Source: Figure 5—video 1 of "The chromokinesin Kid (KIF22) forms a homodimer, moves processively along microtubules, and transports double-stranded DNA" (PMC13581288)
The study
The authors purify full-length, truncated and chimeric Kid proteins and examine their oligomeric state, their behaviour on microtubules and their interaction with DNA, using cell-free assays.

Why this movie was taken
It tests the region of Xenopus Kid (XKid) that follows its motor domain. The protein filmed, KIF1AMD-XKidSt, is a chimera: the motor domain of another kinesin, KIF1A, joined to the possible neck linker and coiled-coil stalk of XKid. There are no cells. Purified protein is added with 2 mM ATP to taxol-stabilised porcine-brain microtubules fixed to glass, and imaged by TIRF microscopy. One panel, one colour (magenta), presumably the fluorescent tag on the motor; the tag is not named for this construct. The microtubules were labelled with a separate far-red dye and no separate microtubule channel is evident in the supplied frames. Recorded at 10 frames per second, played back at 25; the field is stated as 30 µm by 7 µm. No clock or scale bar is visible. About 400 of the file's 1200 frames are distinct, so many are repeats. A companion movie shows KIF1A(1-393)LZ.

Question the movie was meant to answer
How do fluorescent spots of this chimeric motor behave over time on microtubules?

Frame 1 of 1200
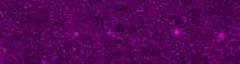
The system is a stripped-down transport reaction: purified chimeric kinesins, ATP as fuel, and taxol-stabilised microtubules held on glass as tracks. Each chimera carries the catalytic, microtubule-binding motor domain of KIF1A on the presumed neck linker and coiled-coil stalk of XKid, a kinesin that helps push chromosome arms toward the spindle equator. In other work, paired KIF1A motor domains take many successive steps toward the microtubule plus end at roughly a micrometre per second or more, because one head stays bound while its partner steps. Single KIF1A heads mostly diffuse along the lattice, tethered by a lysine-rich loop. The experiment therefore asks whether XKid's stalk can pair and coordinate two motor domains: sustained one-way runs would support this, whereas brief binding or back-and-forth wandering would not.

At this moment a few motors appear to be held at the surface, where TIRF excites them. Two distinct spots and two fainter candidates lie roughly in a row along the field's long axis, probably on one unseen microtubule. The brighter spots could contain more motors, but brightness alone does not establish dimers. Motors free in solution probably contribute to the haze. A single frame cannot tell walking, diffusing and stuck motors apart.

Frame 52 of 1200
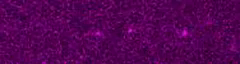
The chimeric motors are walking: two spots travel steadily in one direction along a shared line, which argues against diffusion and for sustained stepping. The two faint candidates in the first note prove to be real motors. Each advances about 2.4–2.7 µm with no visible reversal and keeps nearly the same spacing. About one file frame in six is a repeat, so twelve file frames span a second and this interval lasts about 4.3 s. That gives roughly 0.6 µm/s, under half the 1.5 µm/s reported for leucine-zipper KIF1A dimers (PMC11669854). XKid's neck linker and stalk therefore probably hold two motor domains together so that they step in coordination, though perhaps less efficiently. These tracks do not count subunits.

The brighter motor ahead stays put for about the first 3 s, then moves off the same way at roughly 0.8 µm/s. It may have been paused by an obstacle or by a slow-releasing head. The leading spot vanishes within half a second, short of the field's edge, through detachment or photobleaching. The shared direction fits one microtubule, presumably toward its plus end, although polarity is unmarked.

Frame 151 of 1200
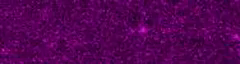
The chimeric motors keep walking the same way, but no longer in step. The bright leader, once held in place, now covers about 6.5 µm in 8.3 s and nears the field's edge at roughly 0.8 µm/s. That is hundreds of 8-nm tubulin repeats without visible reversal, strong support for coordinated heads joined through the XKid stalk.

Behind it, the middle motor slows to about 0.2 µm/s, while the rear one averages about 0.5 µm/s, with a near-stop of about 2 s around frames 97–121. Their gap narrows from about 4 to 1.4 µm. The nearly constant spacing noted earlier was therefore temporary. The slower motor may meet obstacles, or carry a less active head; because it creeps rather than stops, a partly impaired motor is perhaps likelier than one fixed block. Both are dim for a single frame around 101 and are seen at the same places afterwards, which is more likely compression than release and rebinding. By the end both are still bound and moving.

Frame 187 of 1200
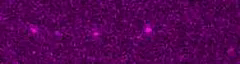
The faster rear chimera catches its slow neighbour, and the two then share one spot that moves at the slow motor's pace. The rear motor closes from about 1.4 to 1 µm behind by frame 163, at roughly 0.6 µm/s, and the two merge by about frame 167. The merged spot creeps forward at only about 0.2 µm/s, as the slow motor did alone. It is about as bright as the two motors added together, so both are probably still there, the rear one queued behind the other, rather than one having bleached or detached. The contact could be simple steric blocking, so it is no evidence of higher-order assembly through the stalk. The leader reaches the field's edge near frame 159 and is lost, probably by walking out.

New motors then bind from solution: one appears mid-field by frame 181 and shifts slightly in the same direction, and a bright one lands near the rear at frame 187, too briefly seen to judge stepping. Both lie on the same gently curved line as the earlier walkers, so one bent microtubule is enough to explain them.

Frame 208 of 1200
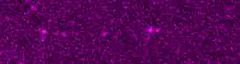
The processive chimeras keep walking, while the merged pair from the last note resolves into two. The rearmost bright motor advances about 1.2 µm in 1.75 s, about 0.7 µm/s, without visible reversal. This newcomer therefore repeats the earlier runs, strengthening the case that XKid's stalk supports coordinated stepping.

Farther ahead, the merged spot lengthens along the track from frame 194, and by about frame 203 a second peak stands about 0.7 µm ahead of the first and draws away from it. The rear peak keeps creeping at the slow motor's pace. One of the two motors has probably stepped clear after roughly 2.5–3 s in the shared spot, which favours queueing over loss of one motor. Either the blocked motor got past, perhaps by changing protofilament, or the slow one was released while its partner stalled. A new motor landing just ahead is also possible.

The mid-field motor disappears after frame 190, and a spot returns about 0.6 µm ahead by frame 205, then 1 µm by 208. One motor walking at about 0.5 µm/s with intermittent signal fits, though replacement remains possible.

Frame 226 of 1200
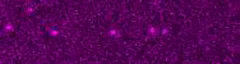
Chimeras sharing this line now behave differently: three walk steadily and one only creeps. The rear motor advances about 1.4 µm and the mid-field one about 1.1 µm in 1.5 s, both without clear reversal, at roughly 0.7–0.9 µm/s. These further one-way runs support XKid's stalk keeping two KIF1A heads coordinated. The mid-field motor, dim at times, moves on smoothly, favouring one walker with intermittent signal.

Farther ahead, the two peaks part to about 1.5 µm. The front one walks at about 0.6 µm/s, like the motor that had caught up from behind, while the rear one advances only about 0.2 µm, like the slow motor. The front peak is also about two-thirds as bright as the slow one, as the catching-up motor was before contact. The fast motor has therefore probably got past the slow one, perhaps by side-stepping to another protofilament, though a fresh landing is not excluded.

Another motor appears at the rear edge from frame 223, and one off the line stays nearly still for about a second, perhaps stuck to glass or a second microtubule.

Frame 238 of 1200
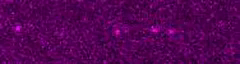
The chimera that entered at the rear edge proves to be another walker, while the fast motor ahead of it is lost. The newcomer advances about 1 µm in 1 s without visible reversal, though the short span makes that speed uncertain. It adds another one-way run, supporting coordinated heads on XKid's stalk. The fast motor steps forward about 0.6 µm more by frame 235, dimming as it goes, and is then lost through detachment or bleaching.

The mid-field motor covers about 0.5 µm, slower than before. The frontmost gains about 0.9 µm, widening its lead over the slow motor to roughly 2.2 µm. That slow motor shifts about 0.2 µm forward, the same 0.2 µm/s creep it showed before the others met it. It is therefore moving, not locked, which suits an impaired motor better than one stuck to the lattice. The off-line motor also disappears, weakening the idea that it was permanently stuck, although bleaching could explain it.

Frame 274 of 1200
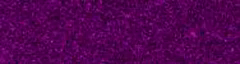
The chimeras keep stepping one way while the slow motor creeps on, before three of the four drop from view within about a second. The rear and mid-field motors advance about 1.3–1.4 µm, roughly 0.6–0.7 µm/s, without visible reversal, although the rear one stands still for its last half second. Independent motors moving at similar rates again fit paired KIF1A heads coordinated through XKid's stalk.

The slow motor gains about 0.6 µm by frame 271, again near 0.2 µm/s. It has now kept this pace through contact and separation, so the slowness probably belongs to the motor rather than to one spot on the track. The front motor is dimmer but can be followed without a break, covering about 2.6 µm at roughly 0.9 µm/s, so it is one walker.

The rear motor is lost near frame 265, the mid-field one near 268 and the slow one by about 275. The front motor stays visible throughout, so a loss of focus over the whole field is unlikely. Detachment or bleaching close together by chance is the simplest reading.

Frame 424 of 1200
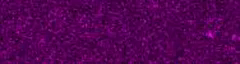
The chimeras keep walking, and successive motors follow the same line toward the same edge. The lone spot left at frame 274 continues its run: it advances about 1.9 µm by frame 298 and about 1.1 µm more by 318, then slows to roughly 0.5 µm/s and is lost near frame 343, still about 1.5 µm short of the edge, through detachment or bleaching.

An elongated signal then appears behind that point from about frame 340 and resolves into two motors about 1 µm apart. Both advance steadily, about 2.6 µm between frames 363 and 408, and by 424 the rear one is near the edge, its partner at or past it. That is about 0.7 µm/s with little change in spacing, so neither blocks the other. Another bright motor lands behind them at about frame 415.

These repeated one-way runs again favour heads paired through XKid's stalk. No motor remains where the slow one was last seen.

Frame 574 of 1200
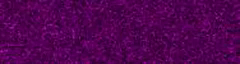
The bright chimera that followed the last pair proves to be another walker. It advances about 3.7 µm between frames 426 and 489, close to 0.7 µm/s, with no visible reversal. Its even pace makes diffusion unlikely and repeats the evidence for heads coordinated through XKid's stalk. It reaches the same edge that earlier walkers reached and is lost there by about frame 490, almost certainly because it walked out.

No comparable run follows for about 7 s. The faint signals that come and go are mostly persistent specks at fixed places, probably material stuck to the glass, and none moves along the line. Walkers as bright as the earlier ones would have left a clear track, so few or no motors are bound at this moment. A chance gap between landings explains this as well as bleaching or a falling supply of active motors, so the empty line does not show that stepping has failed.

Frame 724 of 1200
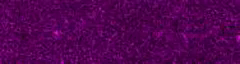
Two chimeras make long one-way runs, so the empty line at frame 574 was a lull in landings rather than failed stepping. The leading motor is clear from about frame 593 and moves only forward, covering about 8.4 µm in 10.6 s to reach the field's edge near frame 722. That is about a thousand 8-nm tubulin repeats at an average of 0.8 µm/s. A run this long and one-directional is hard to explain by diffusion and again favours two KIF1A heads coordinated through XKid's stalk. Its pace varies: about 1 µm/s until frame 659, then almost a stop for nearly 2 s, then about 0.8 µm/s. It resumed without detaching, so the hold is reversible, whether from a head that released slowly or an obstacle.

A second motor lands about 5 µm behind it near frame 600 and walks about 3.2 µm at 0.8 µm/s before it is lost mid-track around frame 652, by detachment or bleaching.

Near the rear, another motor appears at about frame 706 and has not moved by 724.

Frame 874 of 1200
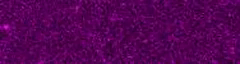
The chimera left far behind in the last note does not walk at all: it stays within about 0.1 µm for nearly 4 s and is gone by about frame 752, when a walker would have covered 2–3 µm. It sits at the place of a faint speck that persists through much of the movie, so it may be caught by something fixed there, on the lattice or on the glass, or its heads may be inactive. Detachment and bleaching cannot be separated. The long-distance walker at the far edge leaves the field by about frame 730, by walking out.

No motor is then detected on the line for about 9 s. A walker would have left a long, clear track in that time, so few or none were bound.

From about frame 864 a bright motor enters at the rear edge and moves about 0.5 µm inward by 874. It lies on the same curved line that earlier entrants followed, so it is probably another walker arriving from beyond the field. A fainter motor is held off the line from about frame 856.

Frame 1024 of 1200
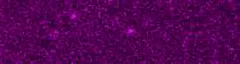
The chimera at the rear edge proves to be a walker: it advances about 4.6 µm by frame 936, about 0.9 µm/s, without visible reversal, and is then lost by detachment or bleaching.

Ahead of it, two different events follow. A bright motor binds to the line at about frame 896, does not move for about 1.4 s and disappears by frame 914. A second motor appears about 2 µm farther on near frame 934 and walks about 4.6 µm by 1024, again fitting coordinated heads on XKid's stalk. It averages about 0.6 µm/s and nearly stops for about 1.3 s from frame 976 before going on. The two are probably separate molecules, since the first never stepped while it was visible, although a single motor that blinked off as it started cannot be excluded.

Off this line, a fainter motor stays put until about frame 950, and another spot is held about 1 µm away, mostly sideways, from about 976. They are probably different motors, stuck to glass or another microtubule.

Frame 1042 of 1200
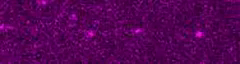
The chimera mid-field keeps walking without visible reversal, advancing about 1.1 µm in 1.5 s. Its 0.7 µm/s continues the pace of its long run, again fitting heads coordinated through XKid's stalk. About 6 µm behind it, a motor lands at about frame 1030 and covers about 0.5 µm the same way in a second, at a steady pace. It adds another run that starts soon after binding.

A third motor, well ahead, appears at frame 1027 and holds its place until about 1040, then shifts about 0.2 µm forward and brightens, perhaps starting to step or joined by another motor. All three lie on the one gently curved line that earlier walkers followed, so a single bent microtubule explains their slight sideways offsets.

Off this line, one motor stays put throughout and another from about 1030, probably held on other tracks or glass. A further motor reaches the rear edge, too briefly seen to judge.

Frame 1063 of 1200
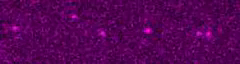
The chimeras near the rear edge, behind mid-field and at mid-field all walk forward. The rear-edge motor, too briefly seen before, advances about 1.7 µm in 1.75 s, or 1 µm/s. The motor behind mid-field covers about 1.5 µm at a similar speed until about frame 1059, then stops without detaching. Such a stop suggests that a head can stay bound through a pause. The mid-field motor gains about 1.1 µm, near 0.6 µm/s, despite dimming around frame 1053. All three again fit heads coordinated through XKid's stalk.

The front motor makes no net progress. Its spot lengthens forward from about frame 1044, and by 1063 a separate motor stands 1.2 µm ahead. The front spot's brief forward shift was therefore probably a second motor sharing it and then walking off, although a fresh landing ahead is possible, since the signal between them is weak near 1059.

Off the line, one motor stays held and the other disappears after 1045.

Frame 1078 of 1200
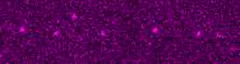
The chimeras split between steady walkers and motors held in place, although all lie on the same curved track. The rear-edge and mid-field motors each advance about 0.9 µm in 1.25 s without clear reversal, near 0.7 µm/s, again fitting heads coordinated through XKid's stalk.

The motor behind mid-field, which stopped near frame 1059, stays stopped. A new motor appears behind it at about frame 1070 and does not move. It sits where another was held around frames 706–752, which suggests that something fixed at that place holds motors. The front held motor makes no net progress. The second peak ahead of it is now clearly a separate walker: it gains about 1.2 µm (near 1 µm/s) and opens the gap to about 2.5 µm. Walkers and held motors therefore mix along one microtubule, so holds depend on the individual motor or on local sites rather than on the track as a whole.

The off-line motor remains held.

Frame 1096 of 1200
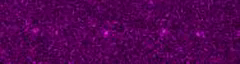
The two steady chimeras keep running while most of the other motors on the track remain held. The rear-edge motor advances about 1.4 µm in 1.5 s without clear reversal, roughly 0.9 µm/s, and the mid-field one about 1 µm, near 0.7 µm/s. Both extend runs already fitting heads coordinated through XKid's stalk.

The stopped motor behind mid-field creeps about 0.3 µm forward, mostly after frame 1087, ending a hold of a little over 2 s. This may be the start of its release. The dim motor behind it and the front held motor make no net progress, so slow release or local obstacles remain plausible.

The walker ahead of the front motor gains only about 0.4 µm by frame 1086, then is lost about 2 µm short of the field's edge, through detachment, bleaching or dimming. The off-line held motor is no longer clear after about 1080; release and bleaching cannot be separated.

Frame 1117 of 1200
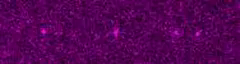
The stopped chimera starts walking again, so the 0.3 µm creep in the last note probably was the start of its release. It advances about 1.3 µm without visible reversal, near 0.7 µm/s. Having paused for over 2 s and resumed without evident detachment, this motor suggests that the hold is reversible, such as a slow head or a local obstacle, rather than permanent damage or sticking.

The rear-edge and mid-field walkers also continue, gaining about 1.2 and 1.8 µm in 1.75 s (roughly 0.7 and 1 µm/s). Three separate motors running the same way again fit heads coordinated through XKid's stalk.

The front motor makes no net progress, and the mid-field walker closes to about 2.7 µm behind it on the same track, so a meeting is likely if both keep behaving as they do. The dim motor behind the restarted one is no longer clear after 1096, through release, bleaching or dimming.

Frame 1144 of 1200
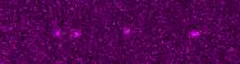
The mid-field chimera runs up to the held front motor, closing a gap of about 2.7 µm. It advances about 2.3 µm in 2.25 s without visible reversal, near 1 µm/s, while the front motor makes no net progress. The front motor dims from about frame 1132 and is hard to see at 1139, but by 1144 a brighter, elongated signal reaches its old position, so both are probably present, almost touching. The walker has not clearly slowed, so whether it will queue, pass or detach is open.

The rear-edge and restarted motors also continue, gaining about 1.7 and 1.4 µm (roughly 0.7 and 0.6 µm/s). The latter now sustains its run, supporting a reversible hold and, again, heads coordinated through XKid's stalk. The rear-edge motor reaches the dim fixed signal that marked an earlier hold, and it has not clearly stopped there.

A bright new motor appears about 2.4 µm ahead of the rear one just before 1144. It lands where another motor was held without moving around frames 896–913, but it has no track yet.

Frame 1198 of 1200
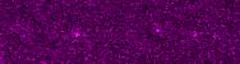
Two walking chimeras meet held ones, and in both cases a motor later emerges on the far side. The rear-edge motor advances about 2.3 µm by frame 1172, roughly 1 µm/s, passing the dim fixed signal without a clear stop. It then merges with the newcomer noted at 1144, which has stayed put and so is held. Their shared spot is brighter than the held motor was alone and hardly moves for about 2 s. In the last half second it lengthens forward, and at the very end two peaks stand about 1 µm apart. The walker probably queued and then got past, though the held motor may have been the one to leave.

At the front, the touching pair shares one spot until about frame 1160, then lengthens forward. A second peak stands 0.6–0.8 µm ahead by 1168–1172 and is then lost, apart from a faint trace near 1180, while a dimmer motor stays at the held position. A walker that passed and soon detached or bleached fits, but the two could have swapped roles.

The restarted motor walks on without a pause, covering about 3.9 µm at roughly 0.9 µm/s. The movie thus ends with sustained one-way stepping, interrupted by holds, which favours XKid's stalk coordinating two KIF1A heads without directly showing dimers.

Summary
Purified chimeras convert ATP energy into one-way walking on a fixed, gently curved microtubule, most simply because XKid's neck linker and stalk pair two KIF1A heads so that one stays bound while the other steps. About one file frame in six is a repeat, so twelve file frames span a second and the movie covers about 100 s. By about 4 s (frame 52), two motors had moved about 2.5 µm in the same direction, and a third had left a hold. By 14 s (frame 167) a fast motor caught a slow one; they shared a spot for about 3 s, and the fast one then probably passed (frames 151–226). New motors bound and walked at roughly 0.6–1 µm/s while the slow one kept creeping at 0.2 µm/s (frames 208–274). Further walkers followed until about 41 s. After a lull, two motors ran together, one covering about 8.4 µm between 49 and 60 s (frames 593–722). After a second lull (frames 752–864), several motors walked on the same track, one stopped and restarted, and others remained held (frames 874–1198). Losses mix walking out, detachment and bleaching.

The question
The spots mostly move processively, in one direction, at about 0.6–1 µm/s over several micrometres, with pauses and occasional holds but no clear reversals. Frames 1–151 show this well, as do 593–722 and 1117–1198; frames 1063–1096 show walkers and held motors together. The companion KIF1A(1-393)LZ movie, timed the same way, shows runs at roughly 1.3–1.8 µm/s, near the 1.5 µm/s reported elsewhere (PMC11669854), so the chimera walks at about half that speed. The movie answers the behavioural question clearly, although run lengths are cut by the field's edges and the field's stated width and height disagree by about 12%, which carries over to the speeds. It answers only partly what XKid's stalk does. Sustained stepping supports pairing of heads, but this movie contains no stalkless control, subunit count or microtubule polarity mark.

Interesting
1. Holds can be reversible. One motor stopped for over 2 s and walked on (frames 1059–1096), and another nearly stopped for almost 2 s within its long run (659–680). Motors were also held twice at each of two places on the track (frames 706–752 and 1070–1092; 896–913 and 1143 onward), which points to local sites. I am fairly sure of the pauses, not their cause: single kinesin-1 motors do not pause preferentially at engineered lattice defects (PMC5347089), and modelling suggests that kinesin-1 sometimes lapses into an inactive state (PMC6139881). Varying ATP and mapping pause sites against obstacle-decorated microtubules would separate these.

2. Motors that meet seem to queue for about 1.5–3 s, after which one emerges ahead (frames 167–226, 1144–1174, 1170–1199). In the first case brightness and speed both suggest that the fast motor passed the slow one, perhaps by changing protofilament. Confidence is moderate there and lower for the others, where the motors could have swapped roles or a fresh landing could mimic passing. Two-colour motors with an imaged microtubule channel would keep identities apart.

3. Speed differs between motors and within runs, from about 0.2 to 1 µm/s. One motor kept its 0.2 µm/s creep from about frame 70 to 270, through contact and separation, while others walked the same stretch faster, so the slowness probably lay in that molecule. Why the chimera is slower than zippered KIF1A is open: XKid's neck linker or stalk may coordinate the heads less tightly. Bleaching-step counts and neck-linker swaps would test this.

